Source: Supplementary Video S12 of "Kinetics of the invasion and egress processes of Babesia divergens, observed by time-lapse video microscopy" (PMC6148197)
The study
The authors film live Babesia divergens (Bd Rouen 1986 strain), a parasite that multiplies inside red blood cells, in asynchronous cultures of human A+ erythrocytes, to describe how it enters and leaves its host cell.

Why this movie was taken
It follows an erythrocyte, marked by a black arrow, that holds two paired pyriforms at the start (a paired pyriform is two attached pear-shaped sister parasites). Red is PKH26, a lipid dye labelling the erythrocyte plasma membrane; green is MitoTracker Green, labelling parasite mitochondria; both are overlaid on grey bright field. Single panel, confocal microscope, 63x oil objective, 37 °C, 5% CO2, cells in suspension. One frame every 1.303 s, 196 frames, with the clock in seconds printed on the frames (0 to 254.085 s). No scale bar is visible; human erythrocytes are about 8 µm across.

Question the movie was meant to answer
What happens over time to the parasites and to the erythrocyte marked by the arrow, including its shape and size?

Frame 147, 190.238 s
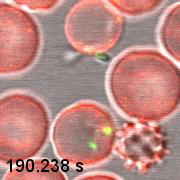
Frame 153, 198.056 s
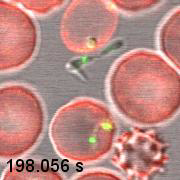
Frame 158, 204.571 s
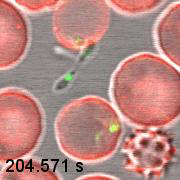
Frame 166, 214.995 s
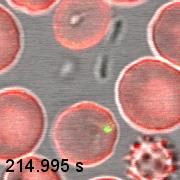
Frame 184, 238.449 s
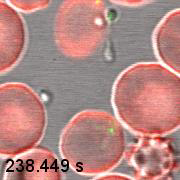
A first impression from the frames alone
The apparent shrinkage could be a disc-to-sphere change with no loss of volume, or even with swelling. Seen in frames: the host goes from a broad, slightly oval outline to a nearly circular one of about three quarters of the diameter, then keeps roughly that size. Inference from a rough scale (uninfected neighbour taken as 8 µm): the new ghost is about 6 µm across. Established knowledge: a normal human red cell has about 135 µm2 of membrane and 90 fL of volume; a sphere of 6 µm has about 113 µm2 and 113 fL. The ghost could therefore hold at least as much volume as before, with little membrane lost. This changes the answer to the size question: a smaller outline need not mean a smaller cell. The blurred, smaller ghost near 246 s could be a section closer to a cap.

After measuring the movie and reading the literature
Host red cell appears to ball up before leaking
As Babesia escapes, the host red cell's outline narrows, but its centre first loses the dimple signal and usually does not pale until narrowing is under way, as expected if a flat disc is rounding up rather than simply emptying; its volume was not measured.

No movie here has depth information, so volume is untested. What can be tested is whether the narrowing looks like emptying or like rounding. A red cell is a dimpled disc with spare membrane; when it rounds up, its outline narrows even if nothing is lost.

The narrowing in S12 is real but milder than described: 71.5 to 59.2 px, ratio 0.83, over 8-9 s, while neighbours keep their size. The cell is nearly circular for only a few frames and then oval. The small ghost near 246 s is best read as a focus effect: the ring blurs, the centre brightens, and size later recovers.

Five events were examined. In 4 of 4 where it can be tested (S9, S11, S12, S13), red signal at the centre, from membrane near the focal plane, falls before most of the narrowing. S11 carries this, having steady neighbours; in S12 a focus drift also dims neighbours. Brightfield density is less uniform. At minimum diameter it is still at or above its starting value in S11 and S13, and within one grey level in S10. In S12 it first rises from 0.085 to 0.134 while the diameter falls to 65 px, but half of that is lost during the last step of narrowing. In S9 loss and narrowing fall in the same second. So 'rounds fully, then leaks' holds clearly in 2 of 5, not all.

Textbook geometry predicts a ratio of 0.84 for rounding at constant membrane area and 0.72 at constant volume. S9, S11 and S12 give 0.78, 0.79 and 0.83, which implies swelling if they are spheres. S13 (0.865) and S10 (0.93) exceed the area limit, so these are not full spheres of an average cell. The paper's mean final diameter also exceeds what a normal cell's membrane could enclose as a sphere. Core density times area falls during narrowing in S11, which speaks for some loss, although this product is biased by shape. Ghosts do not stay spherical: S13 and S10 widen again and S9 folds. The ghost's later outline therefore cannot give its volume, as the first reader assumed.

The source paper reports the smaller diameter and lower density and calls this contraction; its Fig. 4 shows the central patch disappearing, without comment. A later B. divergens paper already names rounding up with reduced diameter and suggests permeabilization. What remains is a modest refinement: narrowing is probably rounding, with dimple loss first and haemoglobin often still present. Swelling and its cause are open, and two malaria papers could not be opened.

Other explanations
1. True contraction with loss of volume or membrane (nearest to the paper's wording): about 15%. For: narrower outline; core density x area falls in S11, and in S12 from 571 to 241 at frames 141-145. Against: density first rises in S12 and S13; central red disappears first in 4 of 4. The product uses core density only and is not total haemoglobin.
2. Leak first, or leak together with rounding: about 20% for haemoglobin-sized leak. For: overlap of density loss with final narrowing in S12 and S9 (2 of 5). Against: S11, S13 and weakly S10. A small-solute leak earlier than haemoglobin loss is NOT excluded and would agree with the best explanation.
3. Focus change alone: about 5% for the narrowing, but a real contributor to the S12 central-red drop. Against: neighbours keep their diameter; S11 neighbours keep their red; the true focus excursion at S12 frames 183-190 shows the opposite signature. It is the likely cause (about 85%) of the small ghost near 246 s.
4. A persistent spherical ghost: not supported. S12 becomes oval; S13 goes from 1.01 to 1.25 and widens 62.7 to 65-66 px; S10 widens back to 60 px; S9 reaches 1.4 and folds.

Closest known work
Nearest, passages opened: PMC12872469 (preprint PMC10002801). B. divergens hosts 'round up' after initial deformation (2.6 ± 3 s, n = 17), attributed to probable permeabilization; with cytochalasin D the host is ruffled, rapidly shows reduced diameter, becomes round and is infiltrated by phalloidin. Same: rounding with reduced diameter. Left as new: the area/volume reading of that narrowing, and central dimple signal lost first with density held or raised during at least part of the narrowing. 
PMC5824807 (opened): P. berghei gametocyte hosts swell before rupture; differs in parasite stage, vacuole and larger, not smaller, outline. 
PMC3564835 (opened): P. falciparum vacuole swelling with osmotic sensitivity; the host compartment shrinks. 
PMC6368063 and PMC5380091: tried, unavailable, so overlap is unchecked. PMC11731718: search hit only.

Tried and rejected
RANSAC ellipse script returned nothing; replaced by trimmed least squares. The S9 radial fit locked on wrong objects; replaced by mask segmentation. S10 cannot test dimple loss. One S11 neighbour track (152,63) jumps between cells and the S13 neighbour track is unreliable: not used. S9 and S10 have no neighbour control. S13 fits are missing at frames 17-18. Density half-times in a check were measured from the pre-egress level, not the peak; the S13 value (20 s) is limited by grey-level steps and has been dropped. Total haemoglobin and absolute volume could not be measured. First draft's claim that density falls only after narrowing was too strong for S12 and S9 and is withdrawn.

